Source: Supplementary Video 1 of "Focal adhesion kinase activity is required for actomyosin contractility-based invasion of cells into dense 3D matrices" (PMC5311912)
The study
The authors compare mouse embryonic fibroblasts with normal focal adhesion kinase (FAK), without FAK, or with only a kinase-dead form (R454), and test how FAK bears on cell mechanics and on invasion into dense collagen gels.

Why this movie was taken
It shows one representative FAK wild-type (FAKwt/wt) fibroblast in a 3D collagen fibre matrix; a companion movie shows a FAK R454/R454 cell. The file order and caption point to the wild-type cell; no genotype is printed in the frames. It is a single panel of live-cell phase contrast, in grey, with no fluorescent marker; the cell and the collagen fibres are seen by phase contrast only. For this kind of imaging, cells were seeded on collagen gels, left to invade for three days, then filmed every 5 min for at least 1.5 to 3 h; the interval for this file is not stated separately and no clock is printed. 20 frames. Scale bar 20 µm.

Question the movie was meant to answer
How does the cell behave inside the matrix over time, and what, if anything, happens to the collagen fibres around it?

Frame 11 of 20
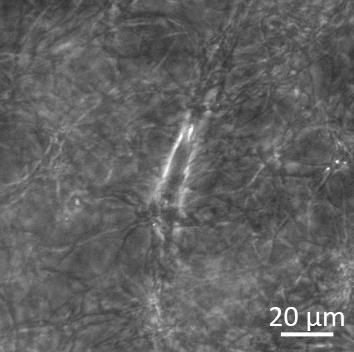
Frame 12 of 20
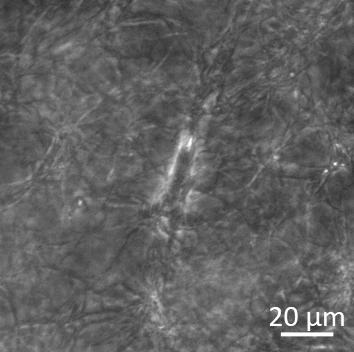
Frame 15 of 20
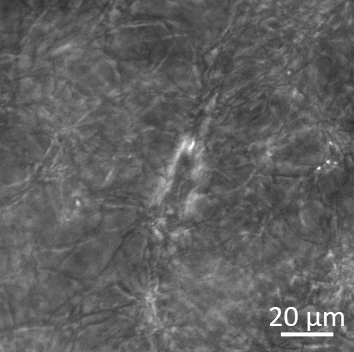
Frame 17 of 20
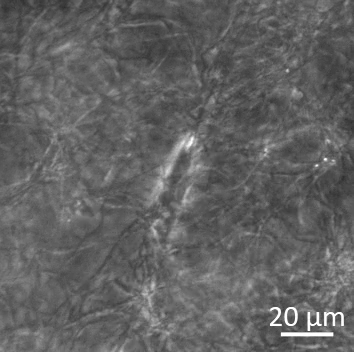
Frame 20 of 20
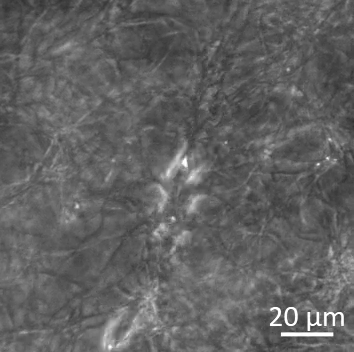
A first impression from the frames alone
Pale tapered strand lies in the vacated track and is lost when the gel recoils. Seen: as the bright-edged body shortens, a pale narrow strip tapering to a point lies outward of the compact structure in line with the cell, clearest in frames 12-16 and 18-19. In frame 20 it is no longer recognisable and the local fibres look disordered, in the same interval as the recoil and rear withdrawal. Established: migrating fibroblasts often keep a thin trailing tail that stays attached after the body has moved. Inference: the true rear may lie about 10-15 µm farther out than the bright margin, and this tail, not the margin, may have carried load until it let go at frame 20. It could instead be a collagen bundle or an empty tunnel that went out of focus.

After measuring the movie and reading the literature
Pale trailing strip lost as cell end withdraws
In one mouse fibroblast shortening inside collagen, a pale strip about 18 µm long stays in the space the cell has left and is lost in the last frame, when the cell end pulls back about 7 µm and nearby gel moves the other way; it is probably a thin trailing tail, but this was not tested with a cell marker.

What could not be tested comes first: there is no membrane label, collagen channel, second focal plane or later frame. This is one strip and one loss event in one wild-type cell.

A fibroblast moving through collagen must let go at its rear. Is the pale strip behind this cell that rear, and does it let go in the last frame?

The strip is real. It runs from the bright outer margin to a point about 18 µm away, is clear from frame 8 and traceable by eye to frame 5. Its inner half has a contrast of 20-42 grey levels in frames 8-19 and 5-7 in frame 20; background median is 9. Some bright material remains at its outer end in frame 20.

In that step the cell end moved about 7 µm inward. This is secure: the best matches exceed 99% of deliberately false ones. Gel 8-15 µm to the side moved 1.1 µm outward in 45 of 45 patches. Next to the strip tip the outward motion is about 3.5 µm, but only 20 of 35 patches matched, mostly no better than false matches; one landmark is better. So opposite motion of cell and gel is seen, while the size of the near-tip recoil is uncertain.

Is the strip cell or collagen? It lies where the cell's right edge stood in frames 1-4. Figure 6F shows this same cell with an outline tapering beyond the bright margin, and the later strip lies along its border. The strip tip moves with the gel (r = 0.94), which shows anchoring but fits a bundle too. A thin cell tail is favoured at 0.55; a slackened bundle, a tunnel and local defocus remain.

Did the tail carry the load? Three measurements give pause. The gel shows almost no net pull over the last seven intervals before the event. A smaller relaxation at frames 7-8 left the strip in place. A thin dark line still leads from the cell tip in frame 20. Load-bearing is therefore inference, about 0.3.

The R454 movie shows a compact cell, so it is no fair test. The paper reports stronger deformation and averaged flow by wild-type cells, with no tail or recoil found in its text. The nearest known work, PMC6414652, shows rear rupture with matrix recoil and body jump, also in 3D collagen. What remains here is one unlabelled example in which the bright margin withdraws before the apparent rear is lost.

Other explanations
1) Collagen bundle pulled tight that slackens: about 0.25. For: moves with the gel, fibres converge there. Against: replaces a former cell edge and lies on the border of the authors' cell outline. Phase contrast cannot exclude it.
2) Empty tunnel or its bright rim, collapsing or tilting: about 0.1. For: vacated track; dark line remains. Against: tapered shape.
3) Local focus change or tilt, strip still present: about 0.1. For: single plane; texture near the strip becomes unmatchable. Against: neighbours match at 0.92-0.96 and the cell end truly moves; local depth change stays possible.
4) A second cell entering lower left in frames 19-20 (seen in the movie frames) could move the lower gel. That end's 2.6-2.8 px motion is therefore not used. It does not readily explain outward motion at the upper end.

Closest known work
PMC6414652 (opened) is nearest: fibroblasts in deformable fibre matrices, also in 3D collagen, stretch matrix, then the trailing edge ruptures, matrix recoils and the body jumps, leaving actin and paxillin remnants. Same: cell end withdrawal with opposite gel motion at the old rear. Different: labelled, many events. What is left here: one unlabelled example in a FAK wild-type cell in which a pale strip stays visible about 12 frames after the bright margin begins to withdraw.
PMC4643399 (opened): fibroblasts in 3D collagen pull matrix from both ends; adhesions detach from fibrils; elongated tails hinder movement under blebbistatin. No strip-and-recoil event in the passages read.
PMC7984637 and PMC6863396 (abstracts only): rear retraction in 3D matrix.
PMC7463699 (abstract only): FAK and the rear of spreading fibroblasts.

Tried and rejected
Stage drift, repeated frames and global defocus: rejected. Dense optical flow underestimated the local jump. Patch matching with a 10 px limit hit its range; repeated with 22 px. A false-match control (1,500 wrong-place matches per patch size) weakened the near-tip recoil estimate, so it is now secondary. Lower-end recoil dropped because another cell enters. R454 movie rejected as a fair control. Apparent inward jump of the strip middle (0.77 at 17 px patch size, 0.49 at 25 px) rejected as within the false-match range.

